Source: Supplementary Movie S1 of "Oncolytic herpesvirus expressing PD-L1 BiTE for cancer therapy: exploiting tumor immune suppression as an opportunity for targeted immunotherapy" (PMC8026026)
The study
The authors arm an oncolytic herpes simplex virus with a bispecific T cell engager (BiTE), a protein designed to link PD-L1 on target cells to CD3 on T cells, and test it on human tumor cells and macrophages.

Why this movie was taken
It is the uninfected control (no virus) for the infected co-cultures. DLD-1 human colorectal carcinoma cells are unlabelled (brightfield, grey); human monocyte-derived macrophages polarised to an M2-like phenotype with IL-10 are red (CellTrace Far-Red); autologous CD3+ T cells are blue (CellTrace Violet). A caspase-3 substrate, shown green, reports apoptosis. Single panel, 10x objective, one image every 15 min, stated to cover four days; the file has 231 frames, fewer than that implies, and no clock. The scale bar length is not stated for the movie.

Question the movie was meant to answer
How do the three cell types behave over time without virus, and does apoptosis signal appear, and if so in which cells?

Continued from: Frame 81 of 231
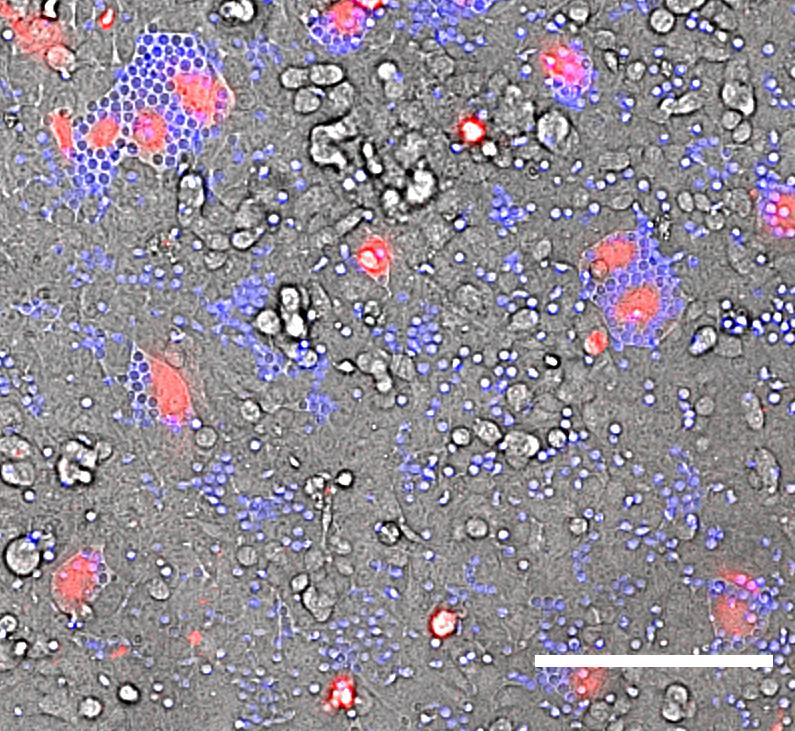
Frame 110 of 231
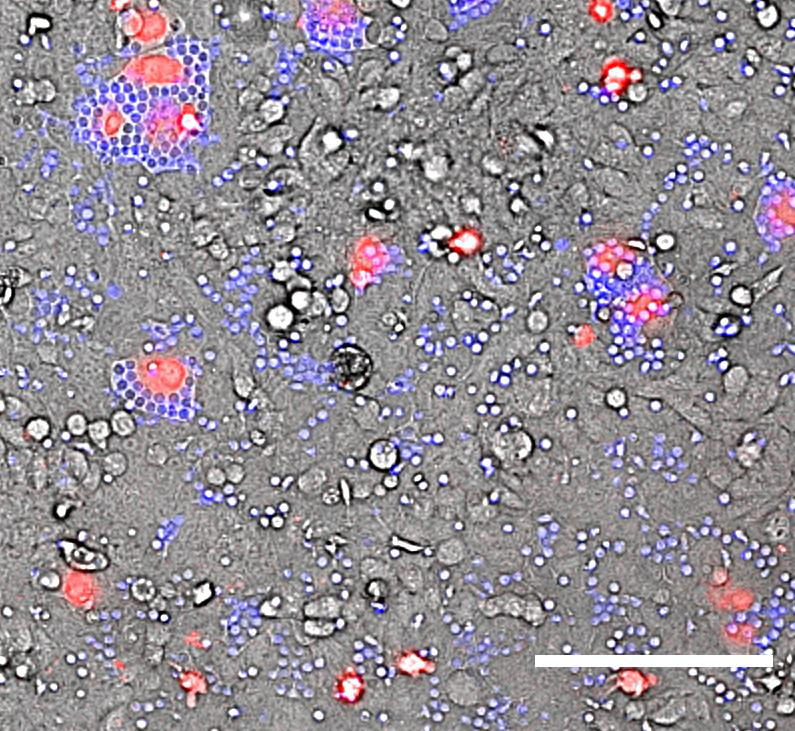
The macrophages' T-cell islands now have different fates, and these support lamellae as what holds them together. The large left macrophage largely stops crawling, and within about 2.5 h its one-sided T-cell border becomes a broad collar that lasts. The upper-left island also persists while its macrophages change places. In the right-hand pair, order fails mainly in the last 2.5 h: the shared sheet shrinks, and T cells turn bright and irregular. They were probably tucked beneath thin lamellae and freed by retraction, although a focus change could contribute. The lower-right island disperses earlier.

An unlabelled cell near the center, probably DLD-1, gives the clearest death sequence yet. It turns refractile by frame 96 and round by frame 99, then its interior becomes dark and granular from frame 101 while its outline stays about as wide. Losing its contents' refractility without shrinking or blebbing, and without caspase-3 signal, is more like necrosis than classical apoptosis, though caspase activity could have been missed. No T-cell attack is evident; a compact macrophage lies nearby at frame 105, but the corpse remains. T cells stay small.

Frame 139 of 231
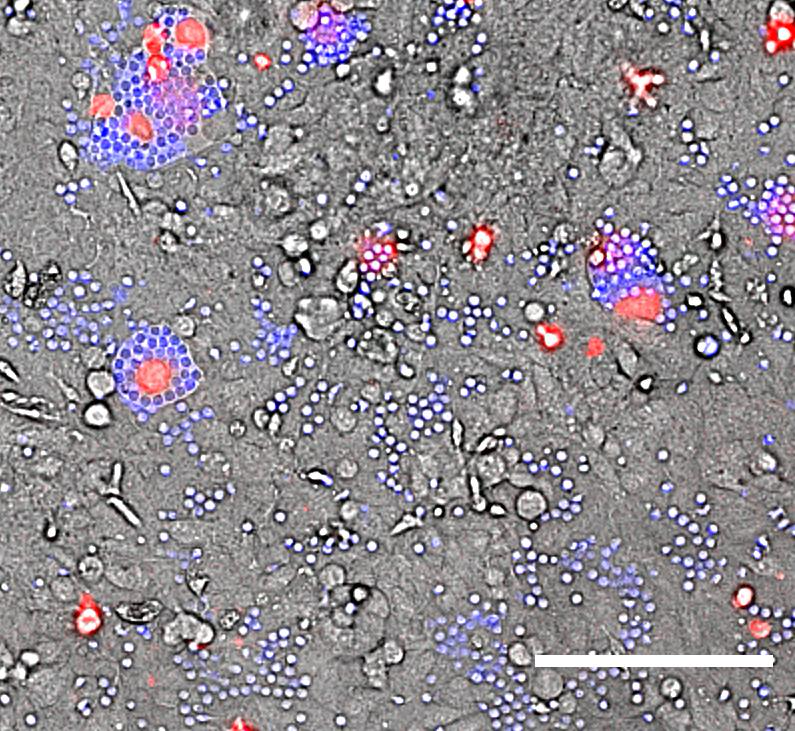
The T cells now show two lasting ways of associating with macrophages. Around the large left macrophage, the collar closes into a ring within a few frames and holds for most of the 7 h, while the upper-left island survives as macrophages rearrange within it. These dark, ordered T cells are probably under thin lamellae. Bright, irregular T cells instead remain on the right-hand pair and gather over a contracted macrophage near the center by frame 129. Retraction therefore did not free the right-hand T cells from contact, as I implied; surface adhesion may hold them.

A compact macrophage stays beside the granular central corpse between about frames 115 and 125, then leaves remnants behind, so prolonged contact does not mean full clearance. In the right-hand pair, a rimmed round body over the upper macrophage could be a phagosome or an overlying cell.

Thin, branched refractile cells, unlabelled and of uncertain identity, become commoner, perhaps DLD-1 cells squeezed by crowding or losing adhesion. T cells stay small, and caspase-3 signal remains undetected.

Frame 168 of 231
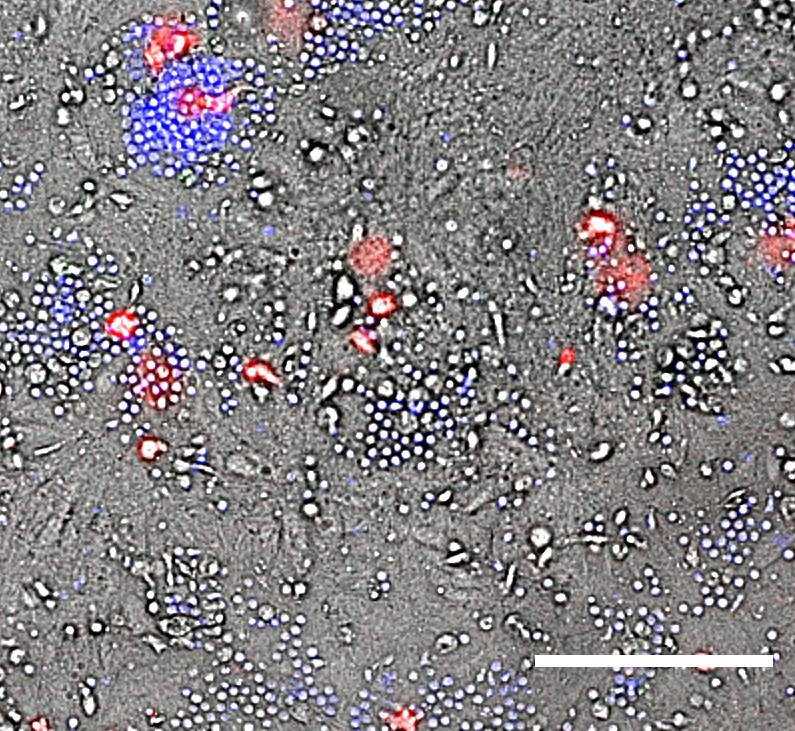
The macrophages are losing the spread margins that ordered their T cells. Around the large left macrophage, the closed ring becomes uneven within about 75 minutes and one-sided soon after; then its dark T cells give way to bright, loosely packed ones, some over the cell body. The upper-left island lasts longer, turning bright and crowded mainly in the last few hours. This fits lamella retraction, but T cells elsewhere brighten too, so a focus shift may contribute. T cells also form a dense raft below the center by about frame 149, without a visible macrophage, so lamellae are not required for such packing.

The T cells outside the upper-left island lose label: those still clearly Violet-positive across the field fall from about 410 to 290. The island keeps its label, so uniform bleaching cannot be the whole explanation; division, dye loss and focus remain possible. Small elongated, dye-poor cells begin to multiply in the last few hours.

The first faint signal in the caspase-3 channel to last appears from about frame 164, below that island and in a larger, irregular unlabelled cell among the T cells at the left. Its size argues against a T cell, but it is dim enough to be autofluorescence.

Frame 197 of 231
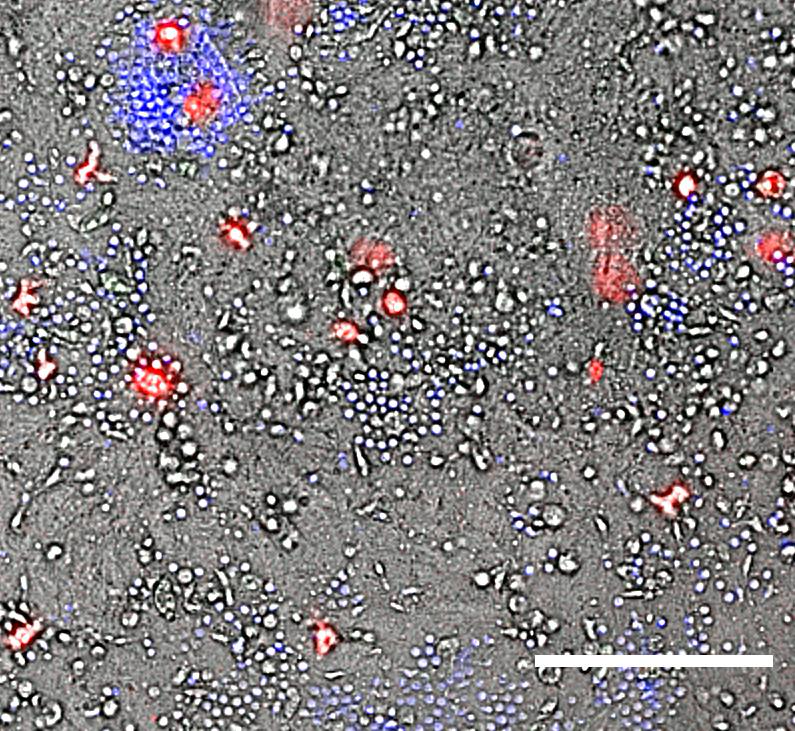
The culture completes its shift from ordered T-cell islands to many scattered, irregular cells. Small elongated refractile cells with little or no CellTrace Violet rise from about 90 to 105 within the first half hour, then increase only slowly to about 120. I earlier favored crowded DLD-1 cells, but many are probably T cells. Round, T-cell-sized cells are losing Violet as well, while the upper-left island keeps its label, which fits patchy dilution by division better than uniform bleaching; in lymphocytes such dyes halve at each division [PMC6446909]. Alloreactivity could drive this, but no division is resolved, and dye leakage, focus or shed tumor cells remain possible.

Macrophages diverge further. The right-hand pair loses most overlying T cells by about frame 183, becoming diffuse and nearly stationary. A compact macrophage reaches the large left one by frame 178; their bodies overlap, leaving one bright body by frame 197, so fusion, uptake or overlap are all possible. Another leaves the upper-left island between frames 183 and 187, yet its T cells stay packed.

Faint caspase-3-channel signal persists below that island and in a few unlabelled cells near the left raft for hours. It tints whole, irregular bodies rather than compact nuclei, so sparse apoptosis and autofluorescence of dying cells are both possible.

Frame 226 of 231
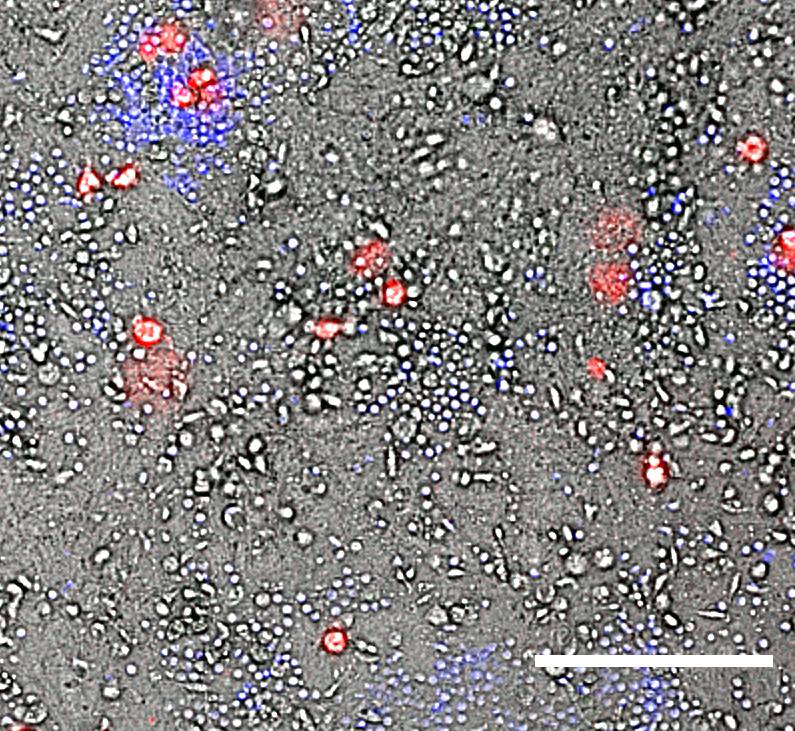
The macrophages now resolve one earlier ambiguity: the compact cell and the large left macrophage separate within about 75 minutes. The compact one stays rounded at the edge of its diffuse, nearly stationary neighbor for the remaining 6 h, so last note's single body was overlap, not fusion or uptake.

Another compact macrophage, left of center, holds its place until about frame 208, then darts into the lower part of the upper-left T-cell island within three intervals and stays among the macrophages there. The compact cell just below the island is a different one, present since the start of this interval. The island is still honeycombed at frame 202, but from frame 211 its lower margin loosens and T cells spill below. The incoming cell's timing suggests that it disturbed their packing, although waning macrophage lamellae or focus could also explain it.

Irregular, poorly labelled cells persist in roughly steady numbers without obvious proliferating clusters, leaving T-cell activation unproven. The faint caspase-3-channel signal near the left raft is no longer clear by frame 226, but the patch below the island and a few others remain, so its total hardly changes. With the tumor sheet still broadly continuous, there is no sign of mass apoptosis or T-cell clearance without virus.

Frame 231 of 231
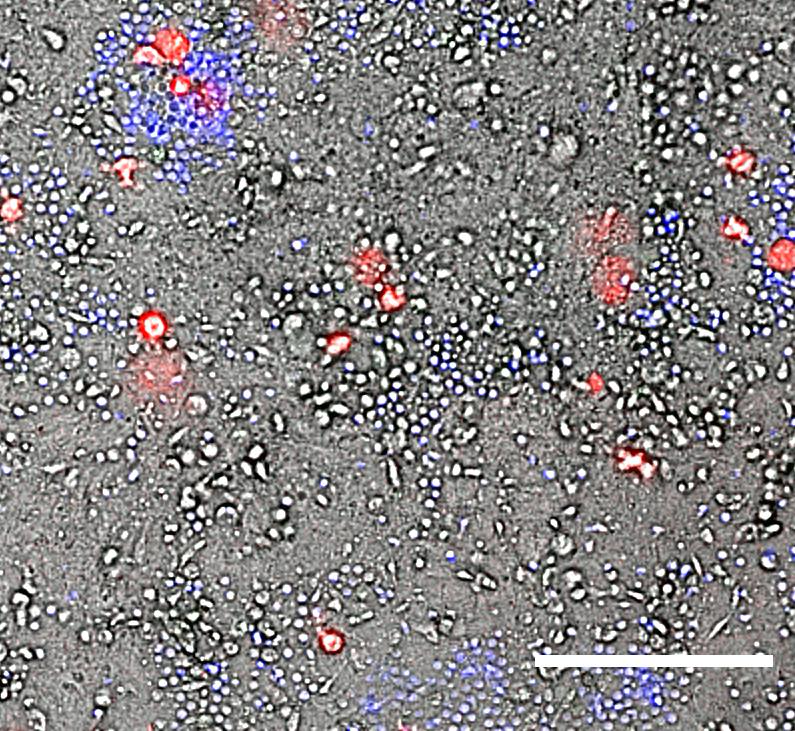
The macrophages end the movie as two populations: compact cells still crawl, while diffuse, spread ones barely move. Of the two compact cells below the upper-left island, one travels steadily to the left edge over about 75 minutes; the other stays beside the island and extends short protrusions, probably probing. At the right edge, a compact macrophage separates from its T-cell-rich neighbor by frame 230. Their shape changes and motility show that rounding did not mean death for these cells.

The upper-left island regains a honeycomb patch by frame 231 as its macrophages rearrange, so the loosening in my last note was partly reversible. Faint caspase-3-channel signal persists in an unlabelled cell at its lower edge and in other small patches across the field. It stays dim and does not spread, which fits either sparse apoptosis or autofluorescence.

Without virus, then, tumor cells, macrophages and T cells largely coexist. Contact is frequent, but neither widespread caspase-3 activation nor loss of the tumor sheet follows, although low-level alloreactivity cannot be excluded.

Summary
Without virus, tumor cells, macrophages and T cells largely coexist for about 57 h at the stated interval (longer if the 231 frames span four days). DLD-1 cells close most gaps by spreading, and probably dividing, within about 13 h (frames 1-53). Macrophages drive most of the early rearrangement: they spread, polarise, crawl and retract their tails repeatedly. T cells pack on or beneath spread macrophages, most tightly around 17-35 h (frames 69-139), and often stay behind when a macrophage crawls off. By about 42 h (frame 168) many margins have withdrawn and most T-cell islands loosen, although the upper-left one persists. By the end, macrophages are either compact and motile or diffuse and nearly stationary. T cells with clear CellTrace Violet fall from about 850 to 290 by frame 168, then level off. Small elongated, dye-poor cells roughly double between about frames 152 and 170, then rise only slowly. The tumor layer shows no large holes at the end, but individual DLD-1 borders are no longer resolved.

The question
The movie answers it: all three populations persist, contact is frequent, and no widespread caspase-3 activation follows. No lasting signal is seen before about frame 164. Faint patches then appear below the upper-left island and in irregular unlabelled cells at the left, and total about 0.15% of the field to the end. The paper's three infected movies show that the substrate works in this assay: by their ends, bright signal covers about 2% of the field with parental virus and 12-17% with the BiTE viruses. Display scaling may differ between movies, so these are rough comparisons. The uninfected patches may be dying DLD-1 cells, but dye-poor T cells and autofluorescence are not excluded. Frames 99-105 show a death-like change without signal, so absent signal does not mean absent death. One field cannot give a death rate or exclude low-level alloreactive killing.

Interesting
1. Ordered T cells within macrophage outlines (frames 30, 53, 139) could be held beneath lamellae, hiding them from or exposing them to macrophage signals. Association is clear; lying beneath is moderately likely, since a raft without a visible macrophage also formed. Test with confocal stacks, inert T-cell-sized beads and LFA-1/ICAM-1 blockade.

2. CellTrace Violet fades outside the upper-left island but hardly within it, as dye-poor cells appear. Uniform bleaching does not explain this; division of alloactivated T cells could, but the loss begins in the first hours, too early for division alone, and focus, stacking or dye loss may contribute. The uneven loss is clear, its cause is not. Test with CD3, CD25 and EpCAM staining, dye-dilution flow cytometry, and T cells cultured alone or without DLD-1.

3. A probable DLD-1 cell turns dark and granular without shrinking or caspase-3 signal (frames 99-105), and a macrophage stays beside the remains without clearing them fully (frames 115-125). Another macrophage keeps granular debris at its edge for hours (frames 53-69). This may be necrosis-like death and poor clearance; confidence is low, from few cells. Test with propidium iodide and pHrodo-labelled corpses.

